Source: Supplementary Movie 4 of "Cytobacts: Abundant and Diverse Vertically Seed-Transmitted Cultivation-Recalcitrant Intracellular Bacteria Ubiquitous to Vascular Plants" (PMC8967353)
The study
The authors look at fresh, thin tissue sections and tissue homogenates of many vascular plants by live bright-field microscopy, and ask whether micro-particles seen there could be bacteria. They also use plating and DNA sequencing.

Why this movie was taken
It is one of four reference movies of pure bacterial cultures, made so that size, shape and movement pattern can be compared with the particles in plant samples. By file order and text this one is Bacillus pumilus, a common laboratory contaminant isolated as an external contaminant; the other three show bacteria isolated as endophytes. The file itself has no descriptive caption, so the species rests on the numbering. No plant tissue is expected. Live bright-field imaging, 100x oil immersion objective (1000x overall); no fluorescent marker. The general method used no stain or a low level of dye; which applies here is not stated. Single panel. The printed clock runs from 00:00:00 to 00:00:20, apparently 20 s. No scale bar; the frame interval is not stated, and many frames are repeats.

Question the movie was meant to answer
What size and shape are the cells of this culture, and how, if at all, do they move?

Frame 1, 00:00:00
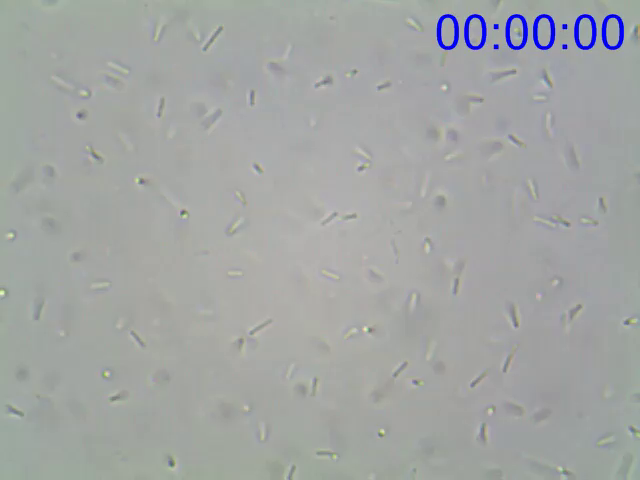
The culture is a population of free rod-shaped bacteria, probably Bacillus pumilus if the file numbering holds, suspended in liquid with no plant tissue around them. In Bacillus generally, a thick peptidoglycan wall keeps each cell a stiff cylinder that elongates and divides across its middle. B. pumilus cells are typically about 0.6-0.7 by 2-3 µm, and motile cells swim with flagella spread over the body, bundled for runs and loosened for tumbles. The movie asks whether these cells swim or are only jostled by water molecules, giving a reference for particles in plant samples.

At the start the cells are well dispersed, mostly single straight rods roughly three to five times longer than wide; without a scale bar I cannot give their size. A few lie end to end or at an angle, which could be daughters not yet parted or chance neighbours. Rods point in every direction and lie at several depths, and focus probably explains why some look dark and others bright. The compact round bodies are probably rods seen end-on or out of focus, though free spores cannot be excluded. Some cells have faint doubles, perhaps from movement during exposure or frame blending, so this frame alone cannot establish motility.

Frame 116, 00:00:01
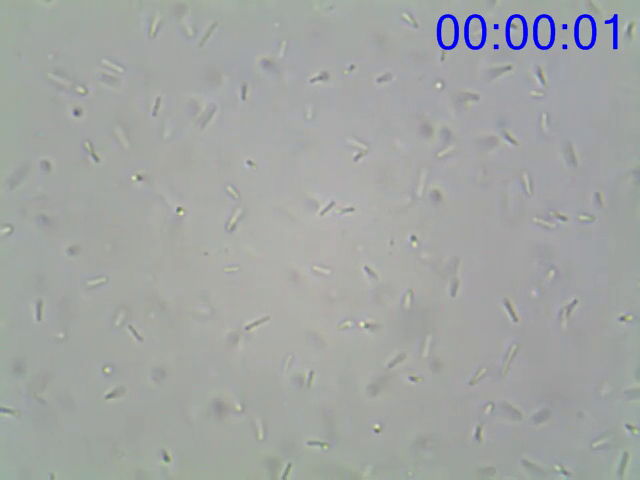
The cells are being jostled and carried rather than swimming: over this second nearly all shift the same way by about a quarter of a cell length, keeping their spacing. That is slow bulk flow or stage drift, since flagellated cells would scatter in different directions.

On top of this, individual rods turn slightly and tilt. One goes from blurred to sharp, while another foreshortens toward end-on, as expected when water molecules strike a stiff micrometre-sized cylinder unevenly. One steeply tilted rod moves steadily about half a cell length beyond the shared drift, which could be diffusion or weak local flow. Swimming Bacillus typically covers several body lengths per second, and no followed cell does so. The cells may lack working flagella or be in a non-motile state; this movie cannot say which.

Two touching rods slip slightly apart, which favours chance neighbours. Several faint doubles keep their places beside their partners, so they are probably cells at another depth, not motion blur.

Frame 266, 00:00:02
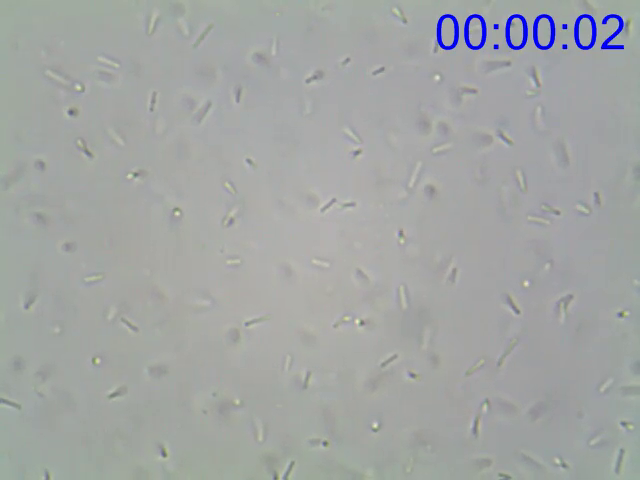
The cells remain passive, and the turning of single rods now fits thermal jostling better than swimming. Most share a slow drift of well under a body length, again in one direction, while neighbours rotate and tilt independently. One rod in a loose group of three swings by a few tens of degrees with little travel beyond the drift. Thermal rotation of a rod a few micrometres long is typically of that order over a second.

Other rods sharpen or blur as they tilt or change depth, and one bright cell lengthens as it turns side-on, which supports the view that many short outlines are foreshortened rods.

A steeply tilted cell creeps along, then jumps nearly half a body length late in the interval. A brief push by flagella cannot be excluded, but one isolated step is not a run, and diffusion or local flow could produce it. One compact round body outpaces the drift without showing a rod outline, so its identity stays open.

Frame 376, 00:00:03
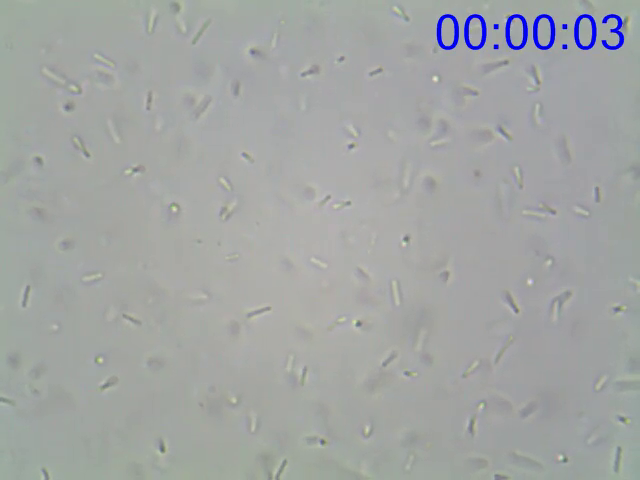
The cells are still drifting passively, and this second shows most clearly that thermal tumbling turns them in three dimensions. The shared drift continues at roughly a sixth of a cell length. One tilted, blurred rod swings gradually into the focal plane and becomes a sharp, full-length cylinder, while another collapses to a compact outline as it turns toward end-on. These opposite changes fit rotation of rigid cells, not growth or shrinkage, which would be far too slow to show in a second.

A compact bright body becomes slightly elongated, supporting the idea that some round outlines are steeply tilted rods. Others stay round, so spores remain possible.

A few cells, including one steeply tilted rod, move a fraction of a length against the drift. Such scatter is expected from diffusion, and none makes a sustained run. Two neighbouring rods draw closer until they nearly touch, probably by chance, perhaps at different depths.

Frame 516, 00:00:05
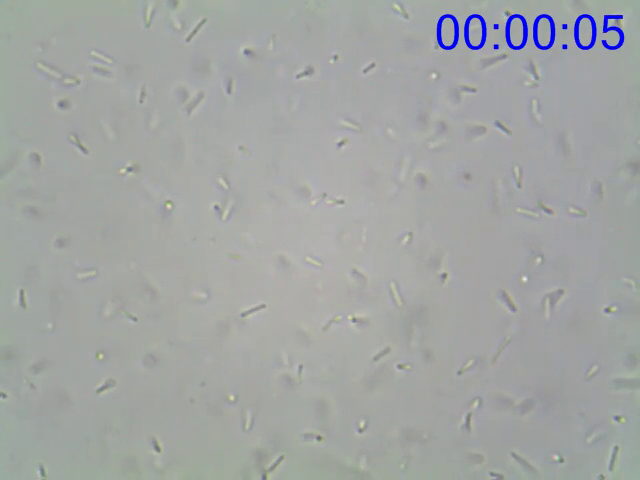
The cells still show no swimming, and rotation in three dimensions now explains one of the compact bodies. A dark-and-bright spot near mid-field keeps its place within the slow common drift, then late in the interval opens into a short rod, so it was a vegetative cell seen nearly end-on, not a free spore. Another compact cell lengthens as it turns side-on. Other round bodies do not change, so this identification cannot be extended to all of them.

One sharp rod blurs early and stays blurred, while a blurred one elsewhere becomes a crisp cylinder. These opposite changes indicate individual tilting or movement in depth, probably thermal, rather than a focus shift affecting every cell.

Two rods that overlap at first slide apart, leaving a clear gap. They were therefore probably chance neighbours at slightly different depths, not daughters joined by a septum. The shared drift is about a quarter of a cell length, and no followed rod makes a run along its own axis.

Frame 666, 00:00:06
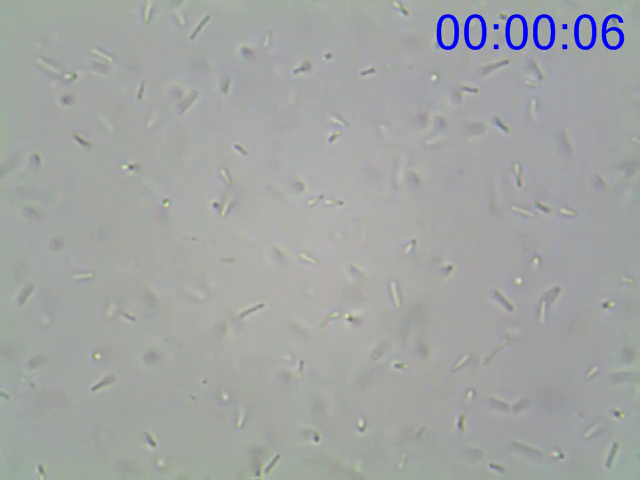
The cells continue to tumble passively, and reorientation still outweighs travel. Most share a drift of roughly a fifth of a cell length, while a long rod near the edge of the group moves slightly against it, a scatter that diffusion can explain. None makes a run along its own axis.

Two faint, compact bodies resolve into short rods, one early and one only at the end, while a crisp rod elsewhere gradually blurs. A nearly upright rod swings over mainly in the second half. These staggered changes favour independent thermal tilting and movement in depth over any response shared by the culture.

A V-shaped pair keeps its contact and angle while drifting as a unit. Daughters still joined, adhesion or chance overlap are all possible; unlike the earlier pairs that slid apart, this one offers no evidence of separation. A small bright sphere nearby also stays round throughout, so it could be a spore or a rod held end-on.

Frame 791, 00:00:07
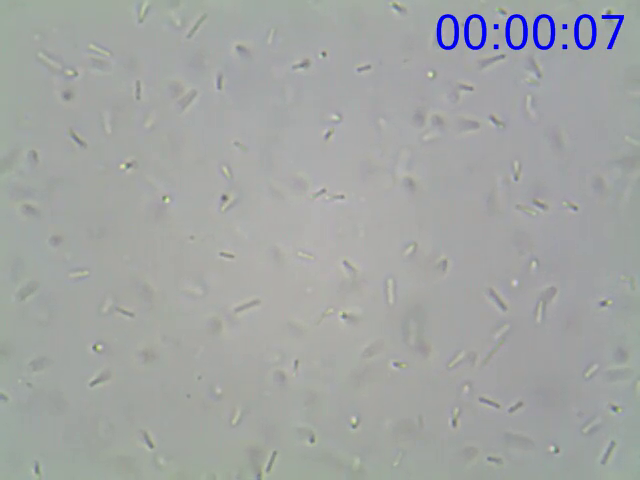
Most cells still tumble passively, but one rod now turns far faster than its neighbours. This pale, slightly defocused cell lies at the end of a long rod and repeatedly swings through tens of degrees, once by about a quarter turn and back within roughly 0.3 s, while keeping its place. Other side-on rods in this culture rarely turn more than 15 degrees in half that time, so thermal jostling is a poor explanation. Working flagella are the likeliest cause, perhaps with the cell loosely held at its neighbour; neither can be seen.

Most cells share another drift of about a fifth of a cell length, while rods switch appearance in opposite directions. Near mid-field, a faint rod becomes crisp and dark while a dark one fades to pale. Such reversals are expected when a refractile cell changes depth or tilt, so they need no change in physiology.

Two broad, blurred rods sharpen together, exposing a clear gap. They probably rose or sank at similar depth, which hints at local flow or some link but proves neither. In a row of three, one rod slides against the drift to lie beside its neighbour, well within diffusion. The V-shaped pair stays together. No followed cell makes a swimming run.

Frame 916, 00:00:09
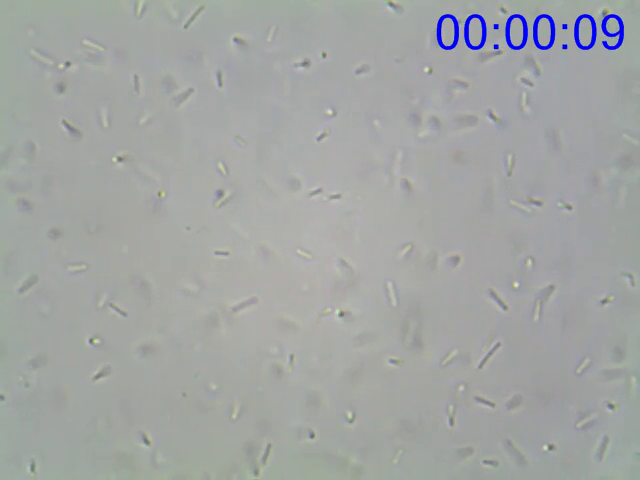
Most cells remain passive, but the restless rod beside the long cell now turns and travels more than jostling should allow. In under half a second it swings through well over 100 degrees, shortening as it tips out of the focal plane, and then swings back. It then slides down the long rod's flank by roughly two-thirds of a cell length, across the drift, and fades late as its contrast passes through focus. Weak flagellar propulsion is likely but unproven. The long rod itself turns from pale to dark in place, so the two are not rigidly joined.

The common drift continues as before, about a fifth of a cell length, with modest scatter that fits diffusion. One steeply tilted cell creeps against it by about half a cell length while its outline broadens and blurs; weak propulsion cannot be excluded there, but diffusion suffices. A blurred rod swings by roughly 40 degrees, mostly late.

A faint body beneath a tilted rod resolves into a short dark cylinder, whereas several sharp rods blur. The V-shaped pair stays together, and two small bright spheres stay round, their identity unresolved. Apart from the restless rod, no followed cell shows directed movement.

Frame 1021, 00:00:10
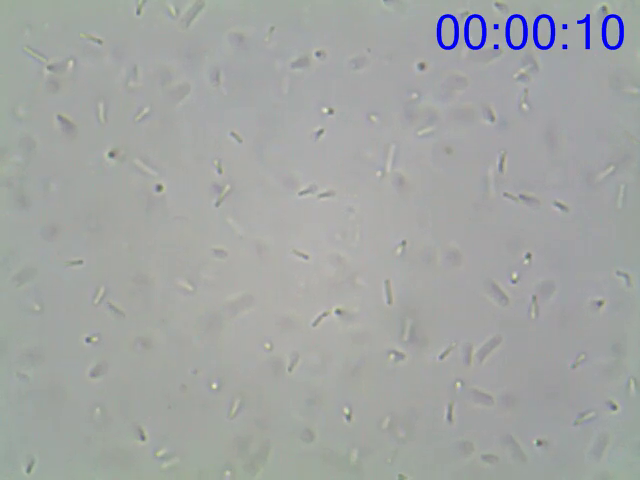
The suspension is probably moving as a whole relative to the focal plane, because the optical changes now share an order across the field. Many pale rods turn dark, several crisp dark rods broaden and blur, and some faint cells brighten into clear cylinders. Much of this comes in the later part of the interval. Focus drift or slow vertical flow could cause it; synchronized thermal tilting of separate cells is unlikely. This weakens my earlier argument that opposite changes in sharpness exclude a shared focus shift, since cells at different depths can sharpen or blur together.

At least two small round bodies also turn from bright to dark while staying round. Their brightness therefore depends on depth and is not good evidence for refractile spores.

Most cells drift together by roughly a fifth of a cell length, with modest scatter. The restless rod is the exception: it reappears as a dark cylinder and moves past the end of the long rod, covering about one cell length in a second, across the drift and roughly along its own axis. This is slow for Bacillus swimming, but followed cells typically scatter by only a fifth of a length per second, so weak propulsion is likely. The rest of the population looks non-swimming.

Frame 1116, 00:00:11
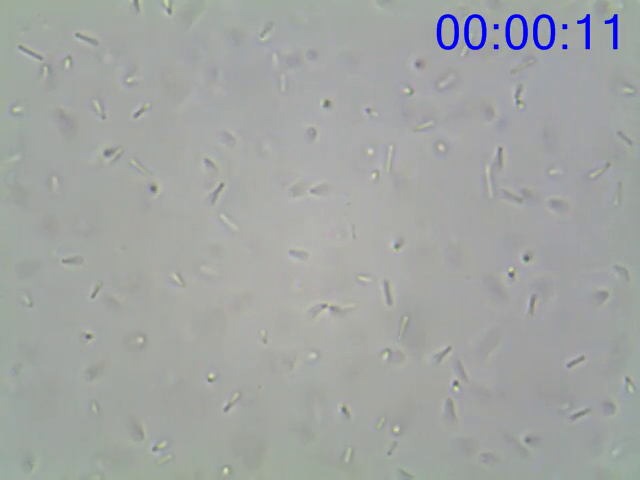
The suspension keeps moving through the focal plane, nearly all of it without swimming, and the optical order from the last interval continues. Faint bodies resolve into pale rods, pale rods turn dark, and dark ones broaden and blur. One rod in an end-to-end pair passes from thin and crisp to fully dark, then fades. A dense cell bends light like a tiny lens, so its contrast reverses through focus. Focus drift or vertical flow probably drives this; settling of micrometre-sized bacteria is normally much slower, so it is unlikely to contribute much.

Round bodies follow the same order: one faint spot brightens while bright ones darken. This again shows that brightness alone cannot identify spores.

Thermal turning still adds to the shared change. A compact body touching a rod near mid-field lengthens into a pale rod, probably tilting toward side-on. The sideways drift is gradual, mostly about a fifth of a cell length. The restless rod travels on in the same general direction by about four-fifths of a cell length, turning some 30 degrees, and slows beside a compact body. That persistence over two intervals favours weak propulsion over diffusion; no other followed cell makes a run.

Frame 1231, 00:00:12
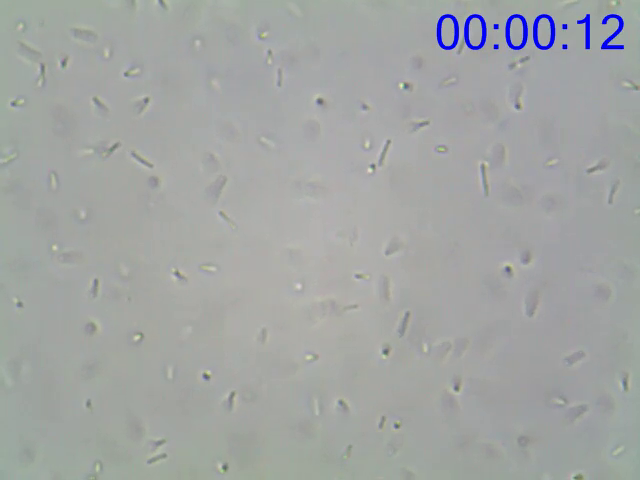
One rod now makes the most active movement of the movie, while the others are carried passively through the focal plane. The restless rod sits beside a compact body until the later part of the interval, then foreshortens, turns through roughly 100 degrees in about a quarter of a second and retreats by nearly one cell length within half a second, stopping beside a tilted rod. Other followed cells almost never move more than half a length in that time beyond the drift. A fast turn followed by a change of direction resembles a flagellar tumble, so this cell is probably motile, though weakly; a push from unseen flow is less likely because its neighbours stay put.

Elsewhere the passage through focus strengthens: pale rods turn dark, and many dark ones broaden and fade. Two long rods each lose almost all contrast before turning dark, one earlier than the other, at nearly the same length, as expected of transparent cells at different depths. One pale rod swings about 30 degrees, then partly back, typical of thermal rotation.

A bright round body becomes a short, sharp-edged oval. It could be a tilting rod, but Bacillus spores are also typically oval. Sideways drift is about a sixth of a cell length.

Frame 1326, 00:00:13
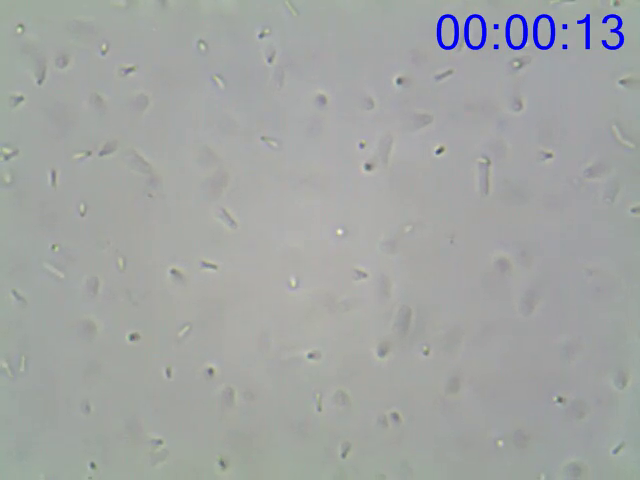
The rods are still carried through the focal plane without swimming, and this vertical passage now clearly outpaces the sideways drift. Most cells shift by only about a tenth of a rod length, with small scatter, yet nearly all change contrast. One rod goes from pale to thin and dark, then broad, while two long rods that began dark widen and fade, mostly late. Their centres barely move, so the apparent widening is defocus, not swelling. Focus drift explains this most simply, though vertical flow remains possible.

The short oval from the last interval dims, turns dark and rotates by roughly 30 to 40 degrees almost in place, as expected of a small body turned by thermal jostling. It stays short throughout, so a spore remains as possible as a short or tilted rod; its loss of brightness does not decide between them.

A faint mid-field body sharpens into a bright round spot, probably another cell or spore reaching focus.

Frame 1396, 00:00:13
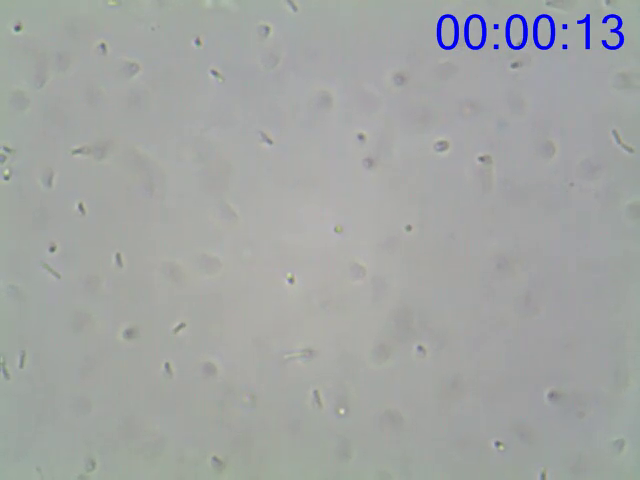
The rods are still passing through the focal plane without swimming, and more now leave focus than enter it. Most sharp dark cells broaden and fade, with fewer replacements, so this depth may hold fewer cells. Sideways travel is only about a fifth of a rod length, and no followed cell makes a run.

One long cell near the edge of the field turns from pale to dark while keeping its length, revealing a slight bend. Single Bacillus rods are stiff, so it is probably two daughters still joined at a septum, though chance contact is possible. A small body at the end of an upright rod turns from bright to dark while that rod fades, so the two lie at different depths or tilts.

A pale mid-field body becomes a dark round spot, and its bright neighbour dims late. Spore germination typically takes minutes, so these are focus effects. The short oval widens into a pale-centred outline, also probably defocus rather than swelling.

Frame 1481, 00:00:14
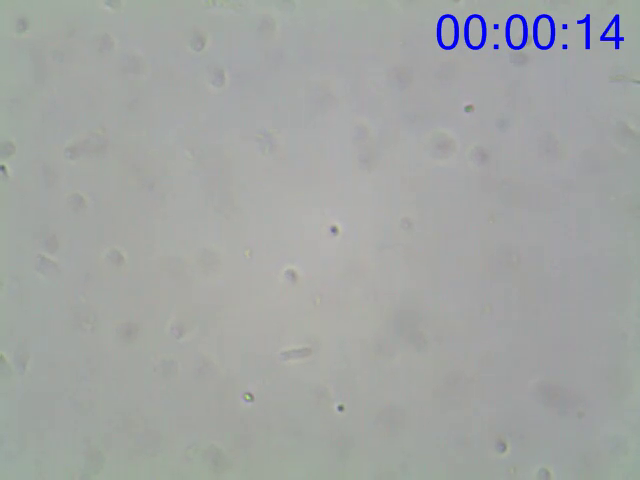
The suspension has moved on to a depth with few cells in focus, and those still sharp are carried passively. Most rods that were dark fade into broad shadows, and only a few cells replace them, supporting the idea that this layer is sparser. It may lie near the edge of the liquid film, but that is a guess. Sideways drift is only about a tenth of a rod length, and no followed cell makes a run.

One lower mid-field rod goes from pale through almost invisible to thin and dark, then broadens at constant length, so its wall shape is unchanged. The bent cell briefly shows a notch at its kink and keeps its angle while blurring, which strengthens the case for two joined daughters.

Two compact bodies emerge from blur, turn bright and then darken, one only late. These and the mid-field spot stay round. Rods held end-on would probably have tilted somewhat, so spores or very short cells gain slight support, without proof.

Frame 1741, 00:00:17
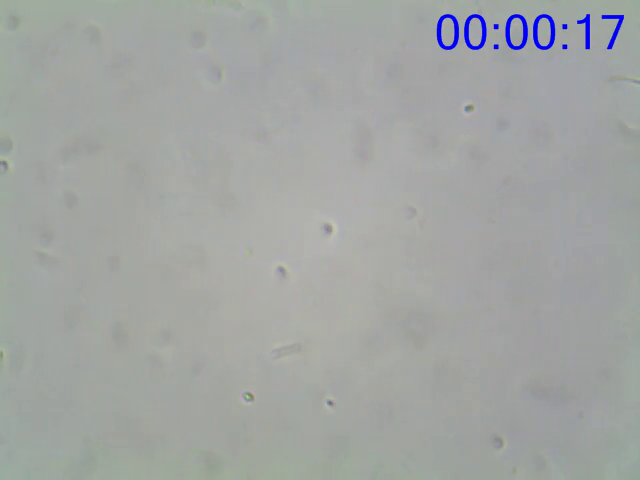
The rods are still carried passively in moving liquid, and the vertical passage now looks like refocusing through a glass surface rather than flow. Around the middle of the interval nearly every cell fades; then the same mid-field rod and compact bodies return in reverse order, the rod with its length almost unchanged.

Two compact bodies keep their positions exactly while drifting neighbours move a quarter to half a rod length, so they are probably stuck to the glass. Several tiny specks and a hair-like fragment also sharpen before and after the blurred phase, and they too stay exactly in place, as a surface with settled debris would. Because all of these blur and sharpen again, the focal plane itself must have moved past this surface and back. Their stillness means the sideways drift is liquid flow, not stage movement as I had allowed. They also make it likely that the sparse layer borders the film.

My earlier argument that staying round favours spores fails for the two larger bodies, since attachment would stop a rod or debris from tilting. The drifting mid-field spot stays compact, its identity open. No followed cell makes a run.

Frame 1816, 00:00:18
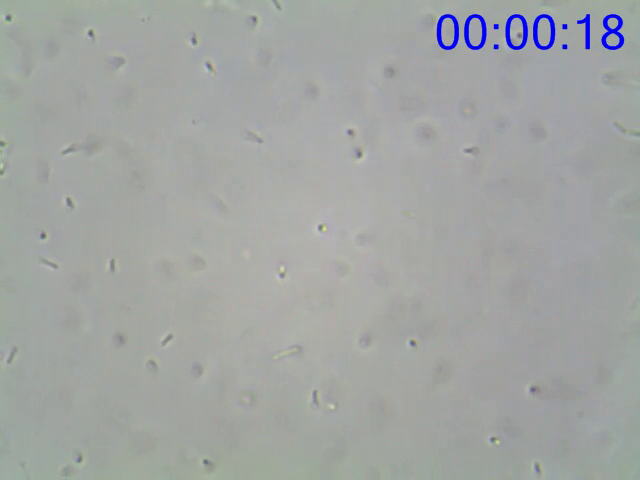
The rods remain passive as the focal plane moves back from the sparse layer into the fuller suspension. The two probably glass-attached bodies stay in place, turn bright and then fade to faint rings, while many rods sharpen around them. This supports the idea that the sparse layer borders the film. The mid-field rod retraces its focus sequence, from broad and pale through thin and dark to pale again, with its length almost unchanged.

The sideways flow continues at about the same slow rate, near a tenth of a rod length per second. Most followed cells shift by less than about a fifth of a rod length, and none makes a run. Thermal turning continues, as one faint compact body resolves into a short rod and swings roughly 20 to 30 degrees before fading.

A single elongated shadow separates into two compact bodies, so blur can merge neighbours into one apparent rod. They may be two tilted cells, either daughters or chance neighbours. An upright rod also comes into focus beside a compact body, which turns from dark to bright; contact between them is unproven.

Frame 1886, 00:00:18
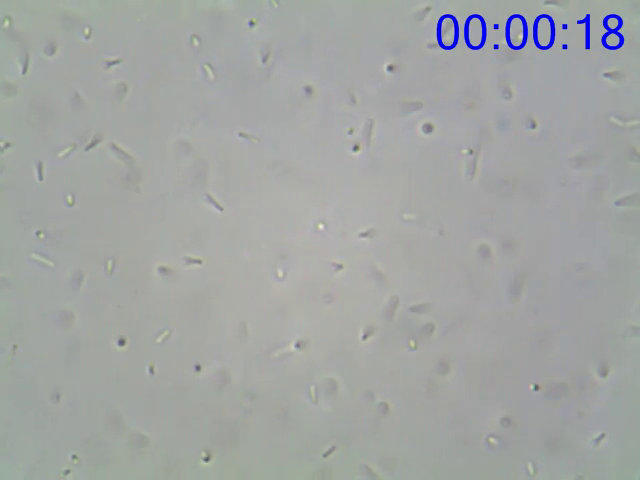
The rods stay passive while the focal plane climbs further into the fuller suspension. Many blurred cells sharpen together, and several dark rods turn pale at nearly constant length and then fade. Most followed cells shift by no more than about a quarter of a rod length, with small scatter, and none makes a run.

Several cells now show one sharp, dark end and a widening, blurred tail. They are probably rods tilted through the focal plane, with one pole in focus and the other at another depth. The pale mid-field rod fades while a dark spot at one end sharpens, which could be its tilted far pole or a separate cell.

In an L-shaped pair, the upright rod turns pale as its partner fades, so the two lie at different depths or tilts and are probably chance neighbours. A broad, ringed shadow contracts into a compact dark body, which is refocusing, not shrinkage. The bent cell at the field's edge reverses contrast but keeps its angle, still consistent with joined daughters.

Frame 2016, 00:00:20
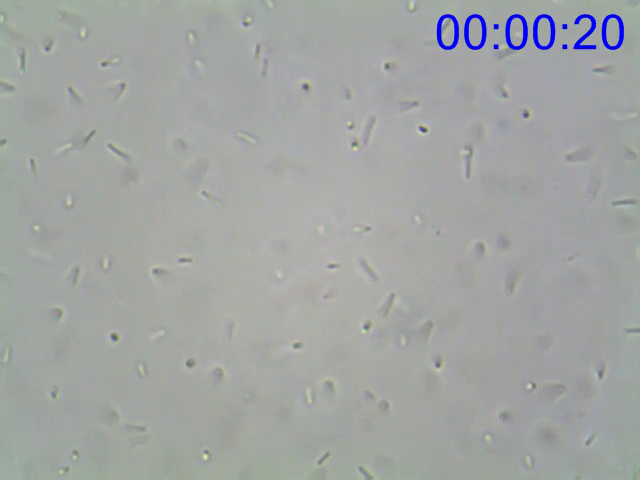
The rods keep turning and drifting passively near the end of the movie, while the focal plane advances a little further through the suspension. Several broad shadows sharpen into dark cylinders, including the upright rod beside a compact body. Another rod darkens, turns pale and vanishes, the familiar contrast reversal through focus. Most cells drift together by about a fifth of a rod length, and no followed cell makes a run.

Thermal turning still shows on top of this. One small pale rod shortens to a compact spot, then reappears pointing steeply, displaced by about half a rod length against the drift. The compact dark body that had shed its ring stays round until late, then opens into a short oval about half as long as the side-on rods. It matches the short oval of 12 to 13 s in size, so it is probably the same body, and could be a short rod or an oval spore.

So far the culture shows stiff, mostly single rods moved by flow and diffusion. The one restless rod of about 7 to 12 s is the exception and was probably weakly motile. Absolute size remains unknown, and non-swimming in the others does not prove that they lack flagella.

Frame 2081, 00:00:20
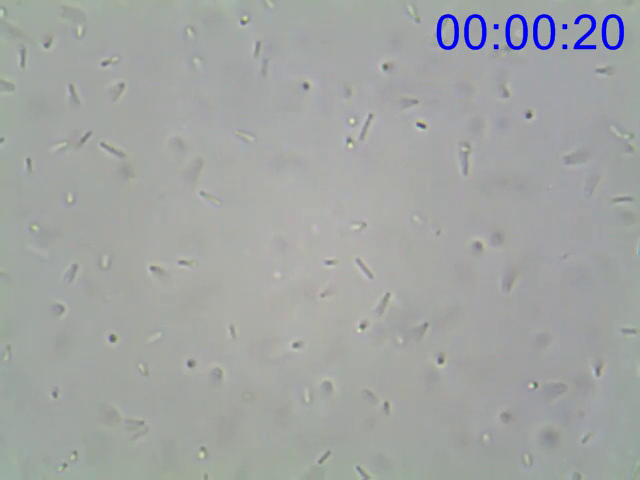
The rods are still turning and drifting passively while the focal plane shifts slightly. Two broad, pale mid-field rods sharpen into thin, dark cylinders at nearly unchanged length, and a round body beside a blurred neighbour resolves late into a short, upright rod.

The clearest thermal turning is in a pale, slightly bent cell at the edge of the field. It holds its angle for most of the interval, then swings downward by roughly 30 to 40 degrees. Its bend persists, so it turns approximately as one body, consistent with two joined daughters, though two overlapping cells remain possible.

Most cells drift together by a fifth of a rod length or less, but several compact bodies stay almost still or move slightly the other way, as diffusion or depth-dependent flow would produce. The small dark oval stays short and could still be a spore or short rod. No followed cell makes a run.

